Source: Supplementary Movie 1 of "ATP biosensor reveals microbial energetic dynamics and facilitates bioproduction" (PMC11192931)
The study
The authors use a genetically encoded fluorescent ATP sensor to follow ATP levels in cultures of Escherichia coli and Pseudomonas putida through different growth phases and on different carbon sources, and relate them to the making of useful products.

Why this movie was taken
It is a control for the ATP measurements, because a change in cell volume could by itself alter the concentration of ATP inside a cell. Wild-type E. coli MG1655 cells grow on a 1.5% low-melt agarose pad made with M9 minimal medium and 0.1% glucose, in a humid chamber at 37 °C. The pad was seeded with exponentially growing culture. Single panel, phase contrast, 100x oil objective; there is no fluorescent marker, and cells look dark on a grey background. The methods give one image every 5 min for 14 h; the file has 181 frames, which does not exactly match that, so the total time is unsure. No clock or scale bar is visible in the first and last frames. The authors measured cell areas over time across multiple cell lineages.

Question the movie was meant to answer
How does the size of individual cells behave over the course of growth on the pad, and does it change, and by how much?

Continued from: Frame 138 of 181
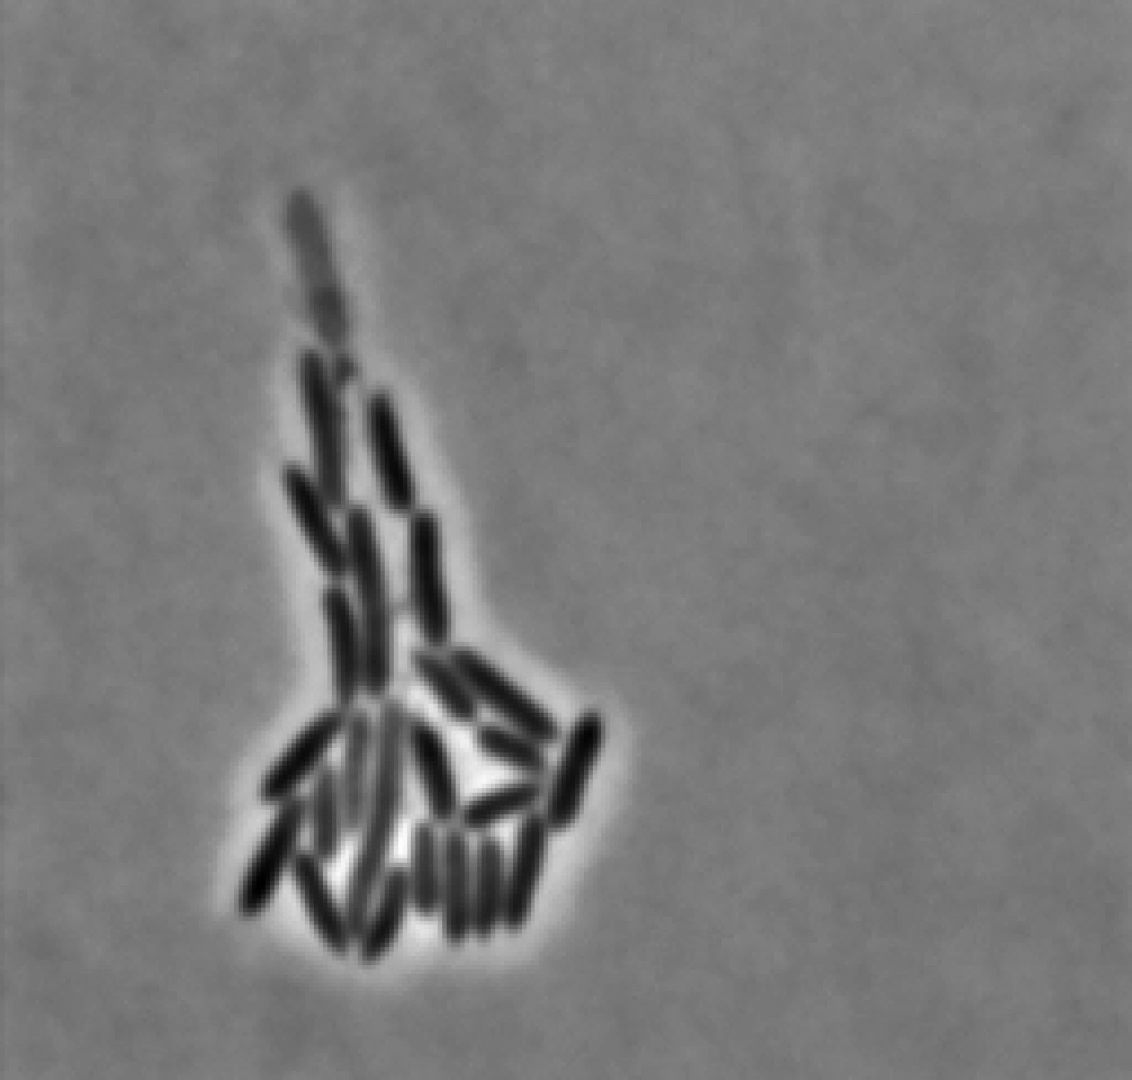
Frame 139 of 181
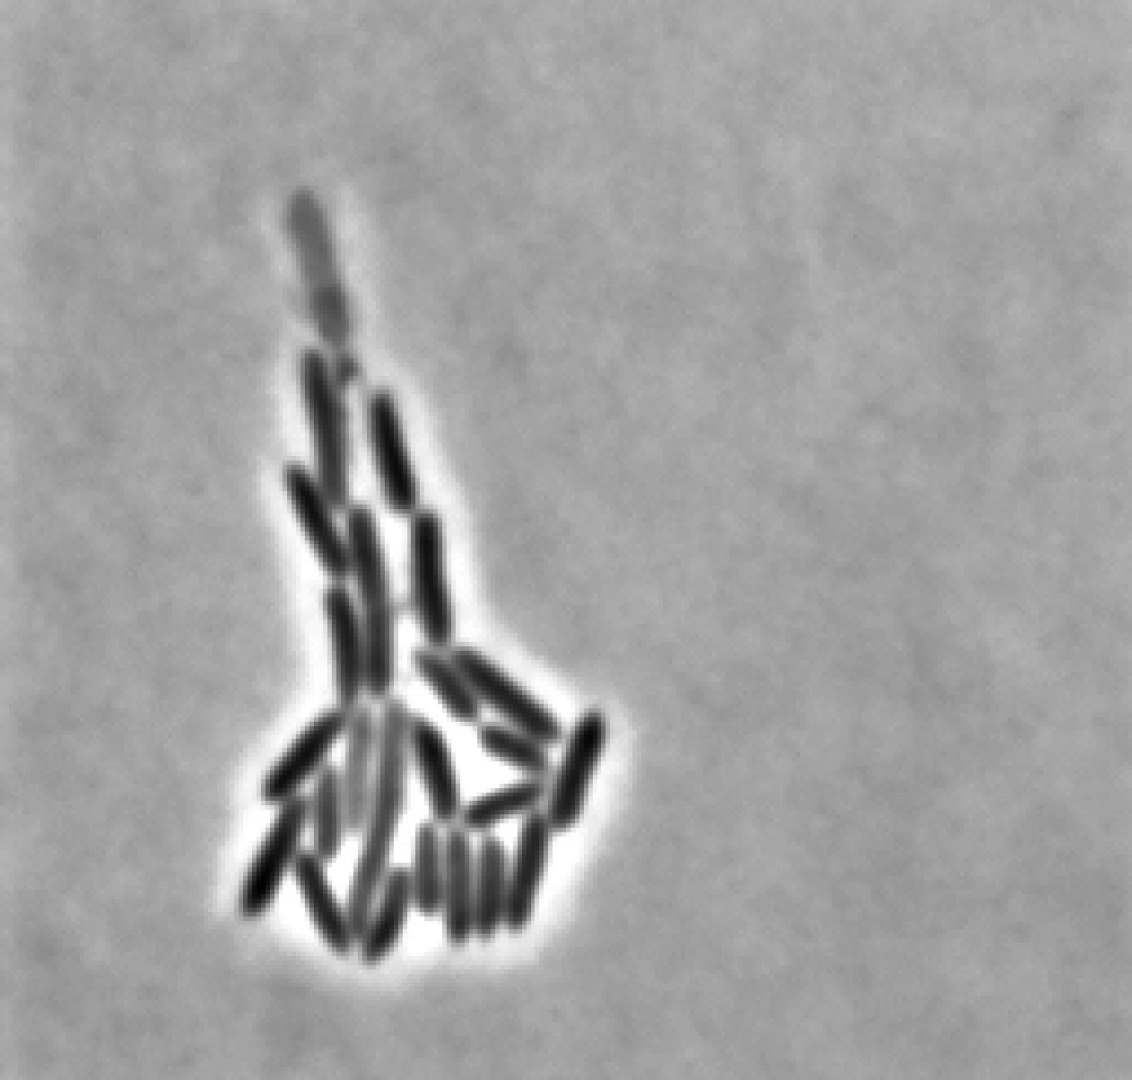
The colony did not visibly change over this single frame. Each of the surviving rods keeps its length, junctions and neighbours, the open gap behind the buckled flank holds its shape, and the long curved inner rod still shows no septum. At the slow pace of the base rods a cell would gain only about 0.3% per frame, so no visible change is what either slow growth or full arrest would give. There is no sign of faster regrowth or of further lysis.

Background, halos and cells all brighten together, as at frame 126, so this is an illumination or display step and not cytoplasm leaking out. The two pale inner rods near the base look paler than the exposed outer ones in both frames and keep full outlines. Halo overlap contributes, but one frame cannot exclude lower cytoplasmic density. The lysed chain stays paler than intact cells without shortening, consistent with a sacculus that still holds its shape.

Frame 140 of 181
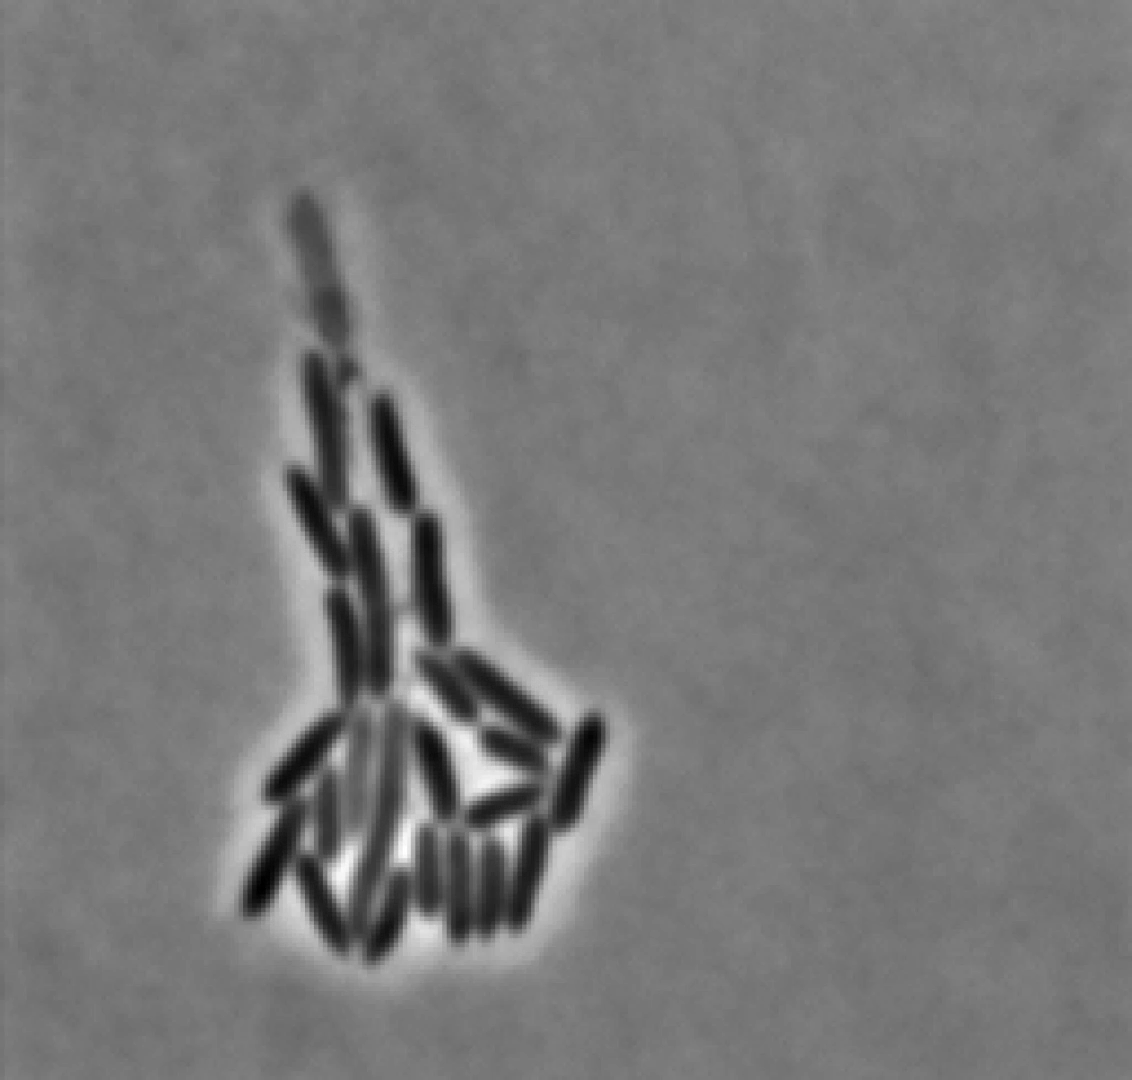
The colony did not visibly change over this single frame. Each surviving rod keeps its length, width and contacts, the gap behind the buckled flank stays open, and no cell newly constricts, separates or lyses. One frame adds almost nothing to the slow elongation of base rods measured earlier, but it shows no sign of faster regrowth.

Cells, halos and background darken together, undoing the brightening at frame 139, so this is a display or illumination shift and not denser cytoplasm. With the halos less saturated, the two pale inner rods near the base still show continuous outlines along their length, so their envelopes probably hold their shape. An outline alone does not show that the cytoplasm inside is as dense as in other cells. The long curved rod still shows no clear septum. The lysed chain stays paler than intact cells and no shorter, so its wall probably still holds its shape without turgor.

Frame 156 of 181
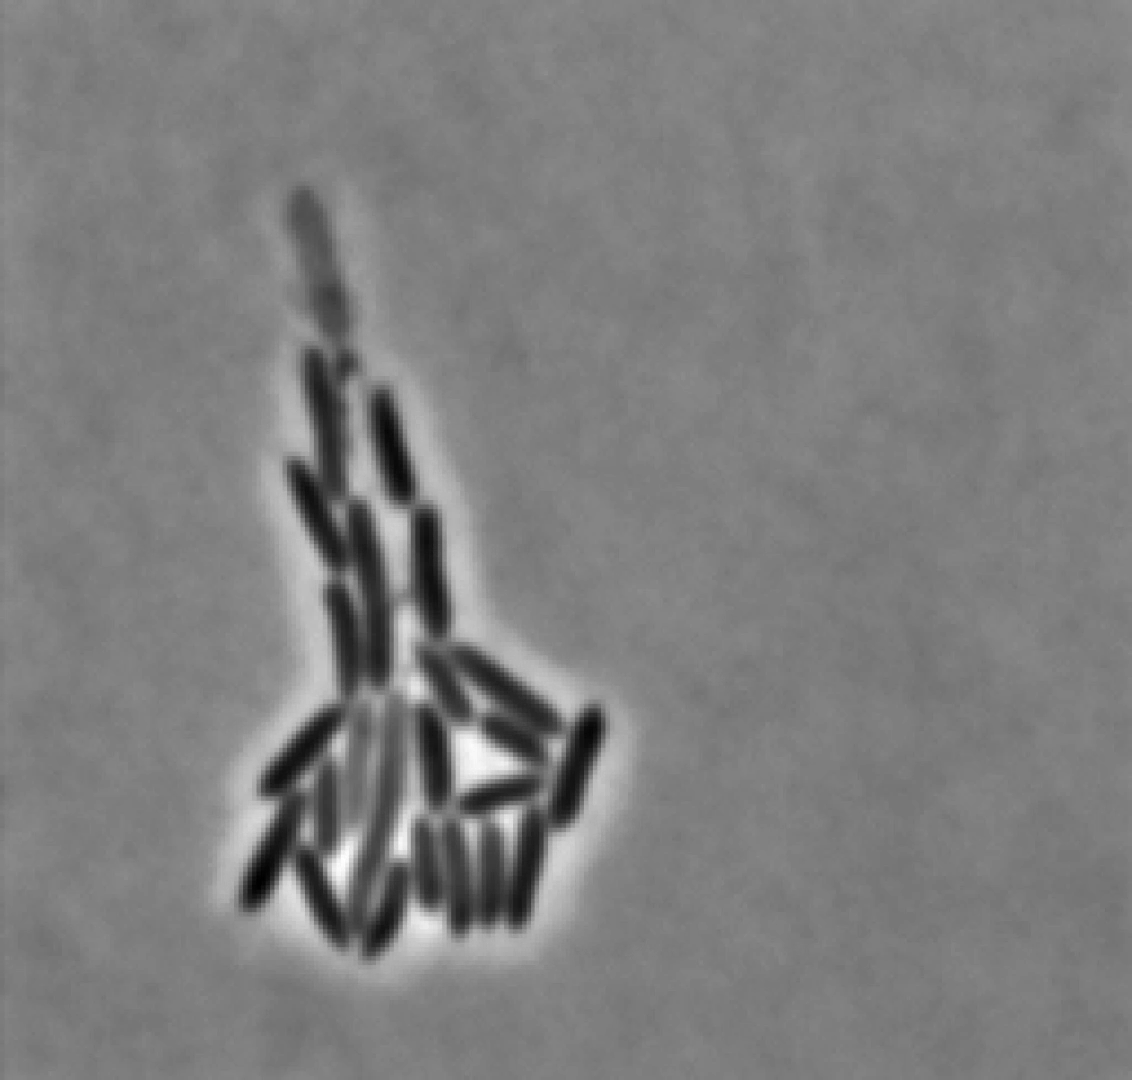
The base and gap rods keep elongating very slowly, while the upper rods stay arrested. Over these sixteen frames the base rods gain about another 3–5% at constant width, whereas the upper rods stay within about 1% of their length. No rod constricts or separates, so this growth adds length without adding cells. Two of the rods bordering the gap turn by a further 6–8°, one swinging to lie beside the long curved inner rod. Slow growth of the packed cells below probably drives this.

No cell other than the lysed chain collapses, so whatever killed that chain is not spreading as abrupt lysis. The long curved inner rod, however, keeps paling while an equally crowded neighbour does not. Its upper half now lies beside the rod that swung in, so halo contributes, but its lower half has also paled slightly. Slow loss of cytoplasmic density is therefore possible.

For the ATP control, cell size is close to a plateau but still uneven and creeping upward in part of the colony. The reason growth slowed remains unseen, and the sacculus of the lysed chain keeps its outline.

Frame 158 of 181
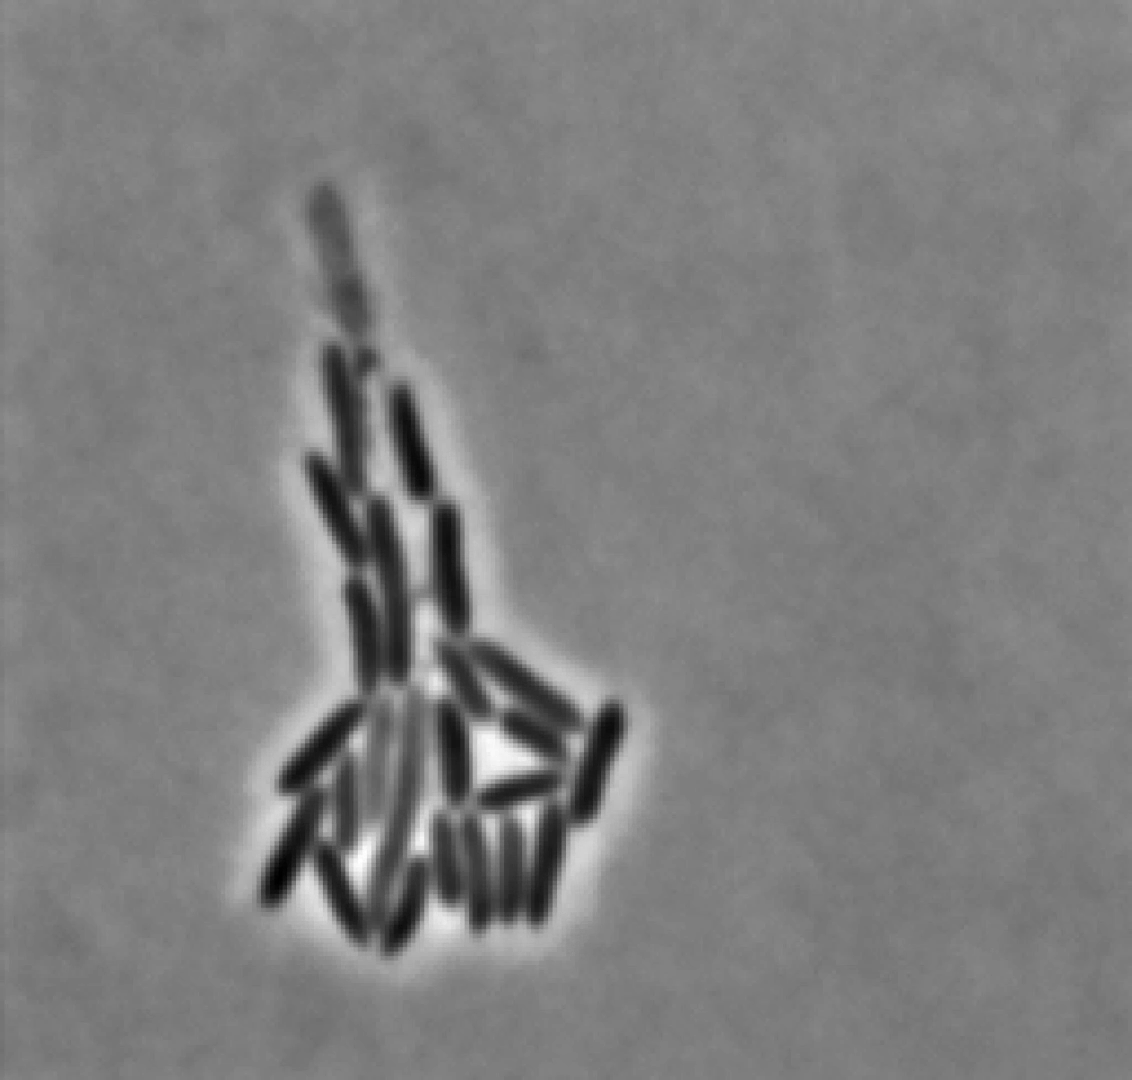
The survivors show no visible elongation, constriction, separation or new lysis over these two frames, as expected at the slow pace of the base rods, which would gain under 1%. The whole colony, including the lysed tip chain, shifts sideways together while its contacts and the open gap stay the same. The pad or stage has therefore moved, and the cells are neither gliding nor pushing on one another. So short an interval adds little to the record of cell size.

The two pale inner rods near the base deserve caution. They stay paler than the four short rods packed side by side nearby, which should also sit under overlapping halos. Crowding may therefore not explain all of the difference, and partial loss of cytoplasmic density cannot be excluded. They do not pale further over these two frames, but phase contrast alone cannot show whether they remain energised.

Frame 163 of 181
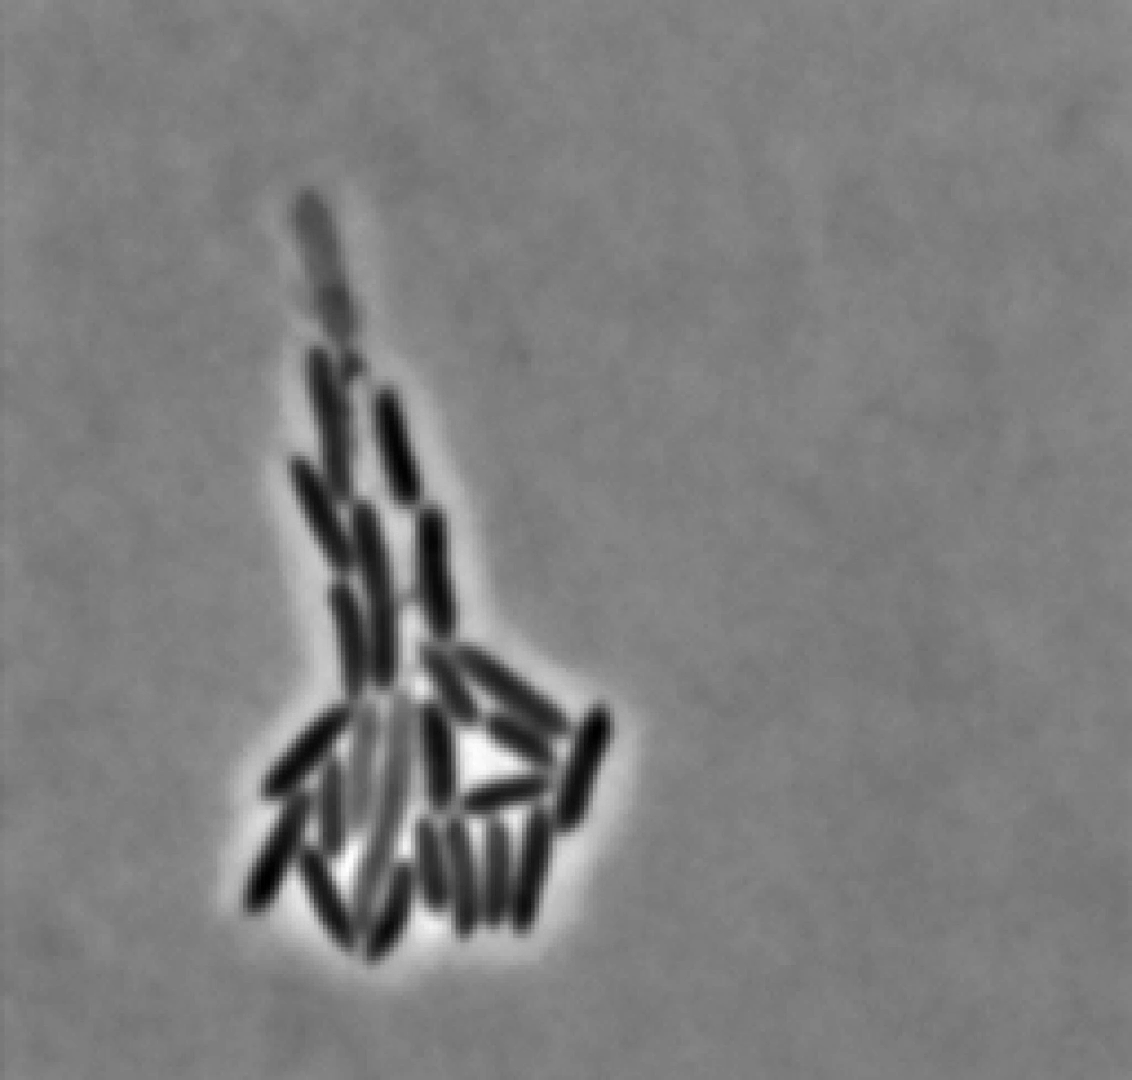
The base and gap rods continue their slow elongation, gaining roughly 1–2% over these five frames, too little to see by eye, while the upper rods do not grow. No constriction, separation or abrupt lysis appears. Size differences left by the last divisions persist.

The whole colony, lysed chain included, jumps sideways between frames 159 and 161 while the open gap keeps its shape. That is pad or stage movement, not growth pressure or motility.

The long curved inner rod pales further along its whole length, even as its neighbours look slightly darker after the shift. Loss of cytoplasmic density is therefore progressing in this cell, probably by slow leakage through a failing envelope, although a small focus change with the jump may sharpen the step. Its outline persists, as it would if the wall kept its shape. The shorter pale rod does not change measurably here. The lysed tip holds its length and paleness, so most of its leakage is probably over and what remains is a sacculus with residual contents.

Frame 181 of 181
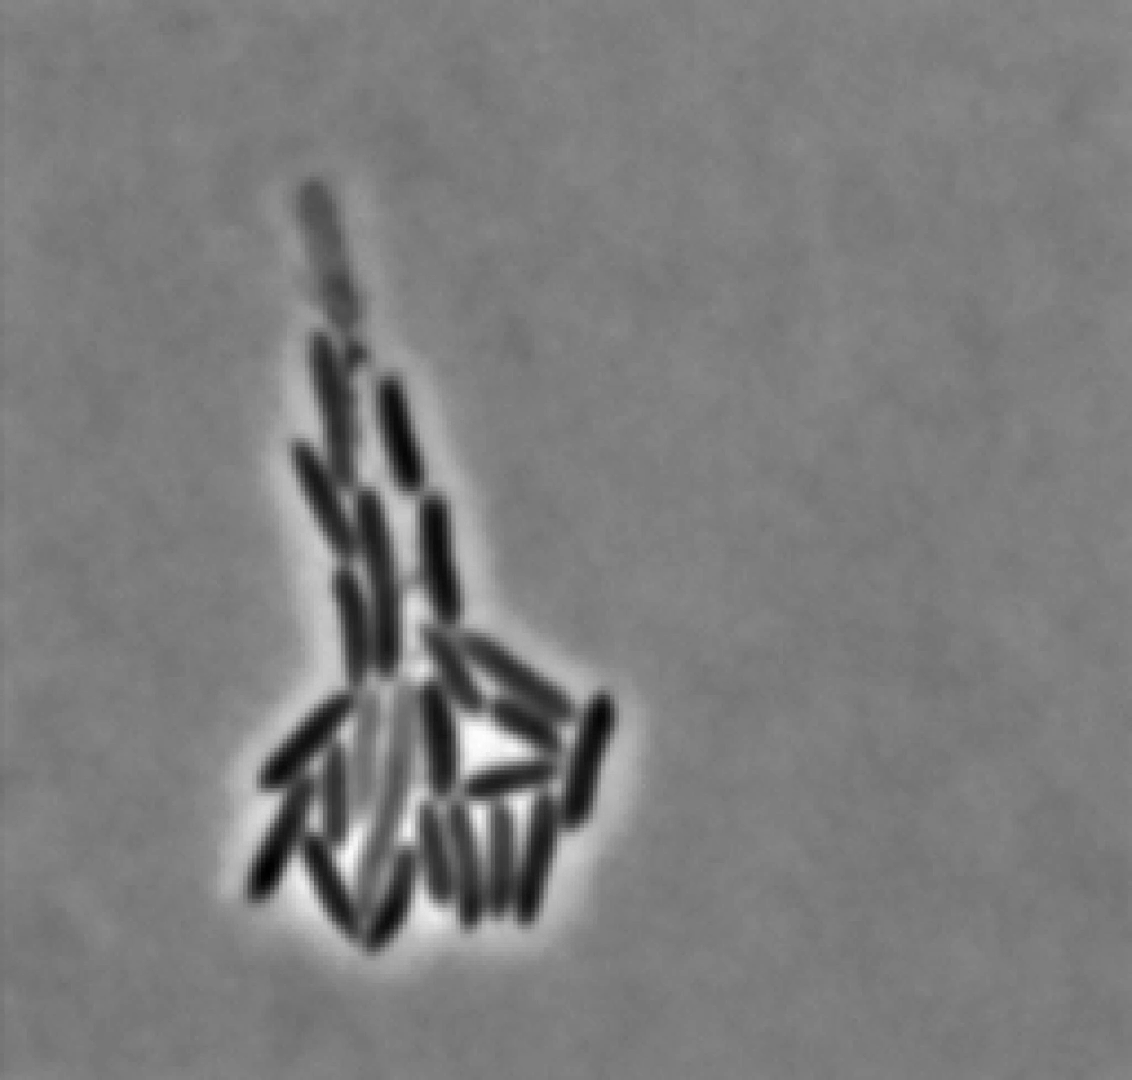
The movie ends with part of the colony still elongating slowly and part arrested. Since about frame 126 the base and gap rods have lengthened by about 16% (7–22% between cells) at constant width, whereas the upper rods beside the lysed chain have shortened by about 3%. This residual growth would need over 200 frames to double a cell, and no cell divides. The upper rods' slight shortening could be mild loss of turgor or cytoplasm.

The two pale inner rods keep fading. By now they have lost well over half their phase contrast since frame 125, while a similarly crowded neighbour is unchanged. Neither had lengthened since about frame 80. Slow loss of cytoplasm is likely, so they are poor guides to cell size, and their ATP would be hard to interpret.

Across this lineage, cell length roughly doubled and halved each cycle at near-constant width, without clear drift until about frame 88. Late divisions with little growth then shortened cells, and slow growth without division has since regained part of that loss. Dividing cells share volume and ATP together, so the size fall need not alter ATP concentration.

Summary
At 5 min per frame (about 7% less if the total is 14 h), two *E. coli* sisters lengthened at nearly constant width, as side-wall synthesis predicts, and divided at about twice newborn length. The first cycle took over two hours (frames 1–28). Elongation then rose from about 2.6% to 3.5–4% per frame, and later cycles took as little as 60–80 min (frames 50–81), probably after adjustment to the pad. Division lost synchrony, and about seventeen cells were visible by frame 88 (7 h).

Elongation then slowed while division continued, so cells shortened (frames 88–121). Two inner base rods had stopped by about frame 80. Reductive division is the likely explanation; its trigger is unseen. The central chain kept extending until frame 107. One flank buckled outward at 108 as the chain's tip began to draw back. The tip paled alone at 110, recovered at 111, and the whole chain lost density at 113 (about 9.4 h), probably by lysis.

After frame 125 no cell divided, but the remaining two dozen behaved differently. Rods at the base and around the gap lengthened slowly, by about 16% by frame 181, and some pivoted. Upper rods shortened by about 3%, and two inner rods faded.

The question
The movie answers this partly. During growth, each cell's length, and therefore roughly its area, cycles about twofold, with no clear drift in newborn size (frames 1–88). Division size varies, with some newborns about 1.4–1.5 times as long as others. Late divisions then shorten cells (frames 88–121): mean length falls by roughly a quarter, to near the founders' newborn length. From 125 to 181 the mean of intact cells creeps back up by somewhat under a tenth, through slow growth without division.

Division shares volume and ATP together, so this fall need not change ATP concentration. The slow late growth would dilute a fixed ATP pool by no more than about a fifth in any cell. One lineage, overlapping halos and no scale bar prevent a precise figure; the authors' multi-lineage areas are needed.

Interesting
1. The central chain's tip lost half its phase density at frame 110, sharply bounded at a junction, regained most of it at 111 as the inner rod paled, and faded with the rest at 113. Lysis is likely; flow of cytoplasm through an incompletely closed septum is a guess. Membrane and septum labels, propidium iodide and imaging every few seconds would test it.

2. Elongation slowed before division stopped, in a colony of only about two dozen cells (frames 88–121), first in enclosed base rods. Slow growth later persisted at the base but not in the upper bundle. Glucose or oxygen depletion, drying or waste from unseen neighbours could cause the slowing. I am fairly sure of the pattern but not the cause. Perfusing fresh medium, varying seeding density and tracking FtsZ with a wall-synthesis probe would separate these.

3. Two inner rods, one long and curved, lost well over half their phase contrast between frames 125 and 181 while a similarly crowded neighbour did not change. Slow loss of cytoplasm is likely, although halo from a rod that swung alongside contributes to the long one. Viability dye, quantitative phase imaging and the ATP sensor in the same cells would show whether they remain energised.

